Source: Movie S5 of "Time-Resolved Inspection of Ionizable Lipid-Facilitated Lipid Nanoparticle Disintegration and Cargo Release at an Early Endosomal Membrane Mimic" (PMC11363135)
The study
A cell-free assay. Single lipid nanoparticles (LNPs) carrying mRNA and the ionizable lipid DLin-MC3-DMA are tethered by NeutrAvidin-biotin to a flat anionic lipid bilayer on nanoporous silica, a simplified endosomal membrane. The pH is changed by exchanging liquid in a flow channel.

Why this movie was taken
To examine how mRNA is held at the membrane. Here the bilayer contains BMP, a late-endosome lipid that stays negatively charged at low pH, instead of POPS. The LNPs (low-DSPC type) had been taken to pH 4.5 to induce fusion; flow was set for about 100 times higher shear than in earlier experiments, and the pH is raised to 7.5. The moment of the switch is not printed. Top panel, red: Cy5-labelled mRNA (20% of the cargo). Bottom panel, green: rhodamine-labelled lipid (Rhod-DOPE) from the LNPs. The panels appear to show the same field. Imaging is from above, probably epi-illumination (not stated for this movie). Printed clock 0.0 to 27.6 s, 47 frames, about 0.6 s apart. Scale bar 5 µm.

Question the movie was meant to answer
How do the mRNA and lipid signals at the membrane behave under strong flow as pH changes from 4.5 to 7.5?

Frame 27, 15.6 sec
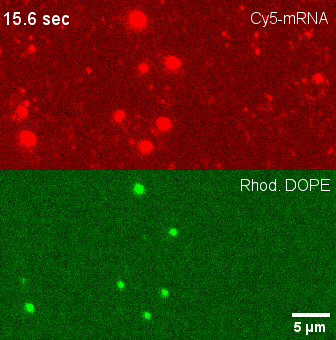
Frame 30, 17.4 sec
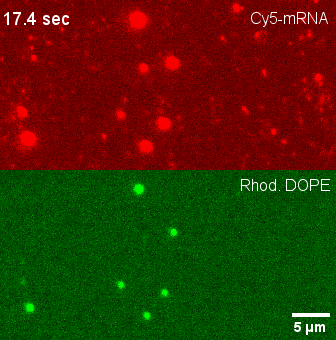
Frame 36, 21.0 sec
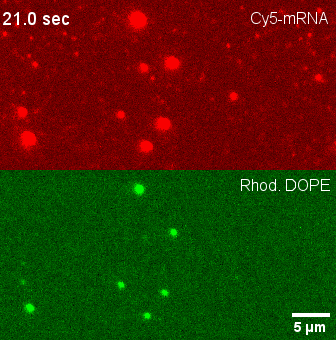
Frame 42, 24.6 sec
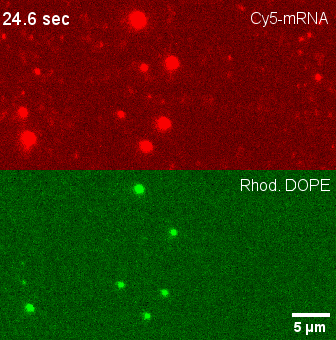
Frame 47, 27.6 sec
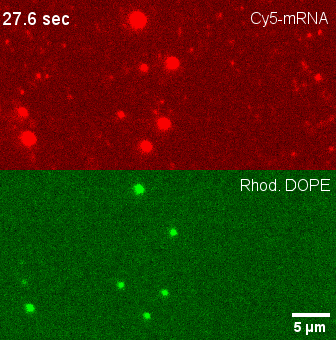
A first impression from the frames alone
A creeping mRNA cluster slows down after release instead of speeding up. Seen: after the mass release this cluster is dragged along the flow at about 0.5-0.7 µm/s, then about 0.25, then about 0.2 µm/s, and stays visible to the end. If rising pH simply removed MC3 contacts one by one, it should speed up until it detaches. Other cargo still moves at about 6 µm/s near 21-22 s, so a general fall in flow is not an obvious cause of the earlier slowing. Inference: the cluster may shed outlying mRNA and feel less hydrodynamic pull, flatten against the bilayer, or keep a contact that does not depend on MC3 charge, such as neutral MC3 or other lipid inserted in the membrane. This would be a persistent, mobile tether at neutral pH.

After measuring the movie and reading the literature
One mRNA clump slows while creeping under flow
When the acid is neutralised under strong flow, one clump of mRNA left on the membrane breaks up, and the piece that stays is dragged at about 0.7 and then about 0.2 micrometres per second; whether it feels less pull or grips harder cannot be told.

When the flowing buffer rises from pH 4.5 to 7.5, most mRNA leaves the bilayer within seconds. The first reader noticed one cluster at upper left that creeps downstream and slows. The cause cannot be decided here: the movie has one such case, and the one test that would separate weaker pull from stronger grip came out too weak.

The slowing itself is real. The cluster is still until frames 21-22, then travels 37 px, about 5 um. It moves at 0.70 um/s in frames 24-28 and about 0.2-0.26 um/s after frame 33. Two speeds with a break near frame 30 describe it (p 0.0012), and a second tracker agrees (break at 32, p 0.006). It first accelerates, as loosening contacts predict, then slows.

The patch loses more than half its clipped Cy5 signal in two frames, fragments separate, and the moving piece fades until frame 30, then is steady. Bleaching is only about 6%. A smaller object catches less flow, so shedding is my preferred reading. From the published flow a 30 nm object would feel about 0.12 pN, and the late creep implies 0.10-0.16 pN; both are rough inference.

Several results go against a simple version. Speed follows brightness overall (rho 0.61) but not within the fading phase (rho -0.31) or the steady phase (rho 0.09), so one shared step carries it. Similarly bright cargo can move ten times faster, so contacts matter as well. Sideways diffusion changed by a factor of 1.27 with interval 0.36-8.1, which allows either less pull or more friction.

Nor is it general: 1 of 7 usable creepers slows significantly, none speeds up significantly. Creeper C holds 0.44 um/s, but only from after the break. Fast cargo continues at several um/s, though it is membrane-coupled and a poor flow tracer. A fall in flow is therefore unlikely, not excluded. Low-flow movie S4 shows no directed creep; no other movie repeats the conditions.

The paper reports that over 80% of mRNA becomes mobile and detaches, and tentatively assigns the rest to adducts. Retention is reported; creep speed is not. Drift as force times mobility, with size setting force and contacts setting friction, is established by the same laboratory. What remains is one modest new instance. Persistence for about 15 s after release is seen; charge-independent MC3 contact is untested.

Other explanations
1. More friction: flattening, a stickier bilayer patch, neutral MC3 or mRNA-lipid adduct. FOR: equal-brightness creepers have different speeds; speed falls in a few frames; diffusion test allows it. AGAINST: contacts not measured; no direct evidence. About 0.25; may act with shedding.
2. Chance choice among wobbling creepers: diffusion-only null rejected at about 5 SD and p 0.0012-0.006, but after-the-fact choice; with 7 creepers the corrected p is about 0.01-0.04. About 0.1.
3. Fall in flow or flow-driven bilayer motion: C does not slow and 1 of 7 slows. Against this exclusion: C is only tracked from f32, after the target's break, and fast-cargo medians fall after f33 on few chains; this cargo is membrane-coupled (free fluid at 50 nm is about 200 um/s), not a tracer. About 0.08.
4. Merged pieces shifting the centroid: possible f24-26, not f27-29, when the piece is clear of the left-behind spot. About 0.04.
5. Later change of local pH: no pH record; cannot be excluded. About 0.03.

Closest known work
Nearest: PMC8517973 (passages read), same laboratory: vesicles tethered to a bilayer in shear; velocity = force x mobility, force depends on size, tether frictions add. Same physics; there size and tethers are fixed, with no pH change and no mRNA. Left as new: one mRNA remnant slowing after neutralisation.
PMC5036154 (passages read): drift plus diffusion give force and size; warns that high flow moves the bilayer itself.
PMC9798854 (passages read): LNPs on a similar bilayer, pH lowered, negligible shear; passages read show no creep.
PMC12673520 (searched inside): serum-treated LNPs; passages found do not describe creep after a pH rise.
Abstract only: PMC6102267 (flow trapping of protruding membrane molecules), PMC10217107 (simulated polymer sub-diffusion on charged bilayers).

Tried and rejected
Fit to unsaturated pixels for true brightness: jumps 3-fold between frames. Rhodamine in the cluster: about 8 grey levels before and 4 along the track; the first is just above the control 95th percentile (6.9), the second inside it (9.8), against 139 in an unfused core; a faint lipid remnant is neither shown nor excluded. Speed-brightness correlation across creepers: rho 0.60, p 0.12, 8 tracks including the label-corrupted one, inconclusive. Guided tracks other than C jump between spots and were not used; D comes from a separate guided track that jumps at f31. The track at (316,21) starts on the printed label and its apparent speeding up is an artefact. One core's drift track failed; median used.

